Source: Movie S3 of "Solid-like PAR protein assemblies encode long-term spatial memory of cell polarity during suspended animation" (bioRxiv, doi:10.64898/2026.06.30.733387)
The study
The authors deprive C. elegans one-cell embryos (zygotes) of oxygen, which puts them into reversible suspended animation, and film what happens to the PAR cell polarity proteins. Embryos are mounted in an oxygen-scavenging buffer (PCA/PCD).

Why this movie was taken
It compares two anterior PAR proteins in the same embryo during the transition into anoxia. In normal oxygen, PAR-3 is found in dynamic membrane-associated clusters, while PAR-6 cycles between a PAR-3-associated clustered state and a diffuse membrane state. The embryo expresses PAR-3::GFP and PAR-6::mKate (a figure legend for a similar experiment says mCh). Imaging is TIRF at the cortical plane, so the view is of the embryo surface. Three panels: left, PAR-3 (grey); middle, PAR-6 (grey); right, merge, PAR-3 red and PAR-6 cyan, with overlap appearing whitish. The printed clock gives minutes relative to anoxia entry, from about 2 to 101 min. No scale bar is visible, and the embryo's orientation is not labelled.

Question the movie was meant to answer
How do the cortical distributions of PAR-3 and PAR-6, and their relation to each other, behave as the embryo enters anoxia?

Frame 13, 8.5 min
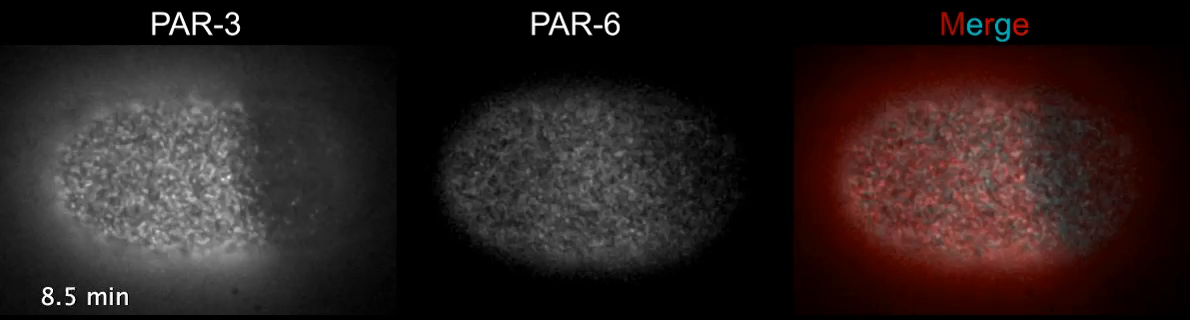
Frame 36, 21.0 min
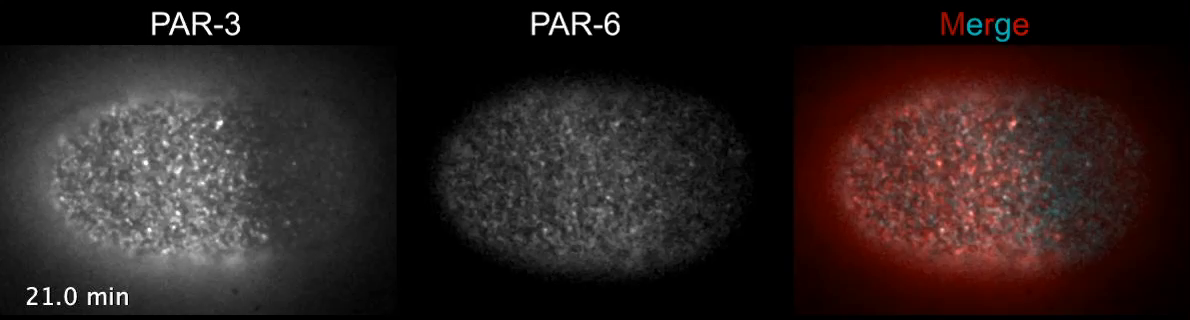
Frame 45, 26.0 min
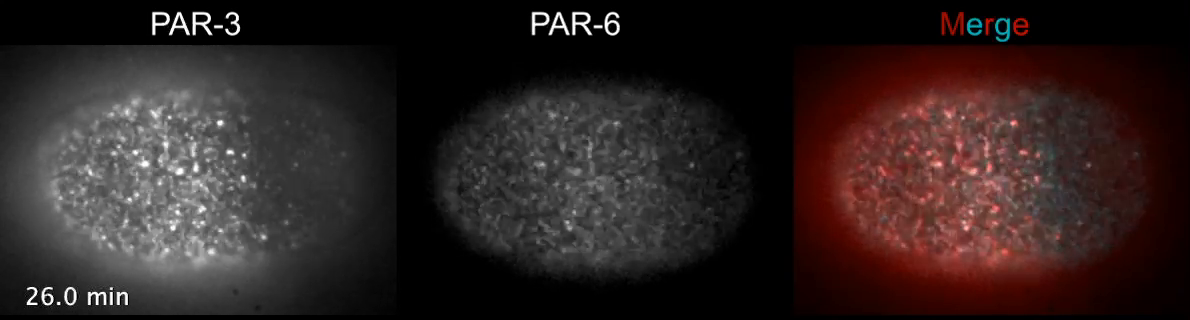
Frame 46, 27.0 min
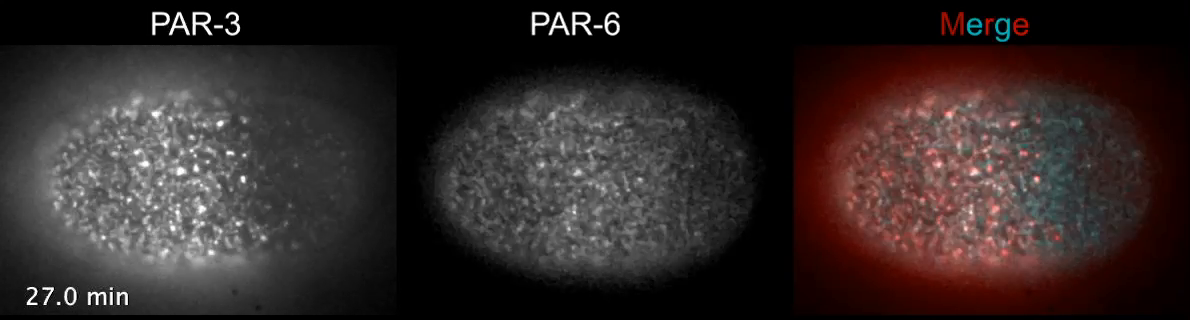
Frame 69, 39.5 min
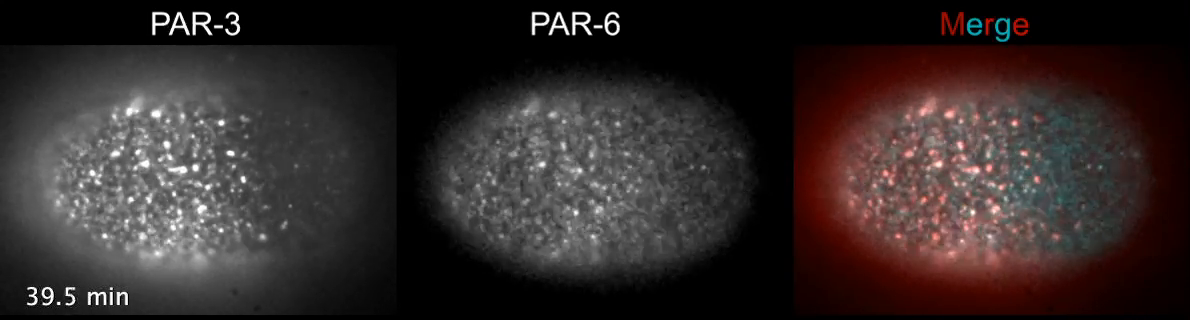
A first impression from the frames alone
PAR-3 coarsens in place into fewer-looking, brighter, separated clusters without visible cortical flow. Seen: close-packed texture at 13 min becomes bright foci with dark gaps by about 45 min, while the domain edge and large clusters hardly move. Known: PAR-3 self-associates without ATP, and kinases such as PAR-1 limit its oligomers. Inference: growth is by local exchange (ripening-like), short-range merging or uptake from cytoplasm, perhaps because phosphorylation falls. This is unusual because anterior clustering is normally linked to actomyosin flow and tension, which should be failing here.

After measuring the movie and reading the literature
Polarity protein clumps brighten in place without oxygen
As a worm embryo runs out of oxygen, the polarity protein PAR-3 gathers into brighter, nearly motionless clumps on the membrane, with no flow seen feeding them once they can be followed; the source paper already reports this growth and freezing.

Missing tests come first. No movie here measures phosphorylation, perturbs actin or myosin, corrects bleaching or shows a normoxia cortex. The cause is therefore inferred, and foci before about frame 40 change too fast to follow singly.

PAR-3 is the scaffold marking the anterior membrane of the worm zygote. The first reader saw its texture become bright, separated, stationary foci between 13 and 45 min of anoxia. The brightening is real: strong foci rise from 11 to 55 and summed amplitude by 52%, while phase-randomised images give 0 and 7 strong foci. It repeats in 4 of 4 embryos, with gains of 24-105% in the other three. It is also a recovery from a dip, since bright foci first decline in all four.

'Fewer, separated' is not supported. Detected maxima are 219 and 215, and removing 30% of foci artificially would have been noticed. Yet random texture yields about 300 maxima, so this is no true count, and the paper, with stricter persistence, reports number rising. The brightest foci become denser.

The lack of flow holds at tile scale. An injected 3-pixel shift is recovered exactly, and mean motion is 0.12 pixels per minute or less in frames 41-66; a near-uniform 0.83-pixel step at frame 79 is probably drift. The other three embryos are also still by frames 41-61, but show up to 1.2 pixels per minute at 13 min. Flow before about 20 min stays open.

Where the protein comes from is unsettled. In this embryo the mean is flat while gaps dim without a local halo, suggesting redistribution. Gap dimming is clear in only one of four embryos, S2 gains 5%, and the paper's anterior membrane signal still rises until about 30 min (Fig 2E). Ripening was not seen, but the test detects a 35% local loss only 30% of the time.

The paper makes this its subject. Text, Figures 2, 3, 6 and S2 and Movie S2's title report growth, immobilisation and loss of ATP-driven disassembly. The authors favour PLK-1 rather than the reader's PAR-1, and Figure 4 shows that oligomerisation is needed for anterior accumulation. PMC11383301, the nearest other paper opened, already describes PAR-3 oligomer size changing by exchange at near-constant density in normal oxygen.

Growth without flow is thus expected from known PAR-3 self-association, not unusual. What remains is measurement detail.

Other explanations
(1) Ripening, small foci shrinking near big ones: no distance dependence (73 small, 36 big, Spearman 0.05, p=0.68), no halo. Test is weak: injected 20/35/50% losses were detected in 12.5/30/64% of trials. Of small foci in frame 55, 22% were gone at 79 and the median of the rest fell slightly, compatible with weak ripening or with turnover. Not excluded, 20%.
(2) Merging: one neighbouring pair visibly abuts to form a bar (frames 43-79, a check crops); merges were not counted systematically. A 30% fall in foci would have been seen and was not. Main route 10%.
(3) Cytoplasmic uptake as main source in this window: Fig 2E and S2 for, flat S3 and falling S4 means against, bleaching uncorrected. 30%.
(4) Sharpness or reduced motion blur only: autocorrelation half-width does not narrow (2.71 to 2.91 px), and amplitude keeps rising after motion has stopped (3-frame sums 5842 at frame 79, 7817 at 179). As whole cause 5%; contributes early.
(5) Directed flow feeding foci: not seen after frame 40 in any of 4 embryos; small embryo-wide motions at 13 min cannot be told from drift. 5% after frame 40; open before.
(6) Fall of PAR-1 phosphorylation, the reader's idea: Fig 1J keeps PAR-3(S950A) asymmetry, which tests asymmetry and not growth. Untested, 10%.
The rivals overlap and do not sum to 100.

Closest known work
Nearest: the source preprint itself (opened), same embryos, same result, same reasoning.
PMC11383301 (opened by keyword): PAR-3 oligomers in normoxic C. elegans zygotes; size and density rise while cortical flow transports PAR-3, then size falls in maintenance phase at roughly constant oligomer density; exchange and feedback model. Same: oligomer size set by exchange. Differs: no anoxia, opposite direction.
PMC7211019 (opened by keyword): Par3/Par6 puncta and droplets exchange and fuse; differs in liquid-like fusion, overexpressed or purified protein.
Not opened, openings only: PMC5563072, PMC5583741, PMC10238861 (PAR-3 assemblies, oligomerisation, flow); PMC8849385 (ATP depletion promotes bacterial condensates).
Left as new: no biological claim; only unpublished detail, a tile-scale flow measurement after about 22 min and absence of a local depletion halo, the latter with low power.

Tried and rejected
'Constant number of foci' (my first draft): withdrawn as a cluster count, because phase-randomised texture gives about 300 maxima against 219 and 215 real; only 'no fall of 30% or more' is kept. All-focus neighbour distance: dropped, insensitive. 'Constant total' as general: dropped, S2 +5%, S4 -3% and -6%. Tracking big clusters back from frame 79: hops among fast-changing foci, drift uncorrected, net displacement up to 9 px. 3-frame averages understate early amplitudes; single frames used instead. Edge estimate after frame 79 switches feature. Small-foci survival in later windows: no consistent distance trend, large foci also fall (ratio 0.89, 0.82; uncorrected drift). Early S2 matching: repeated frames and decorrelation. Absolute amounts not attempted on 8-bit display-scaled video.

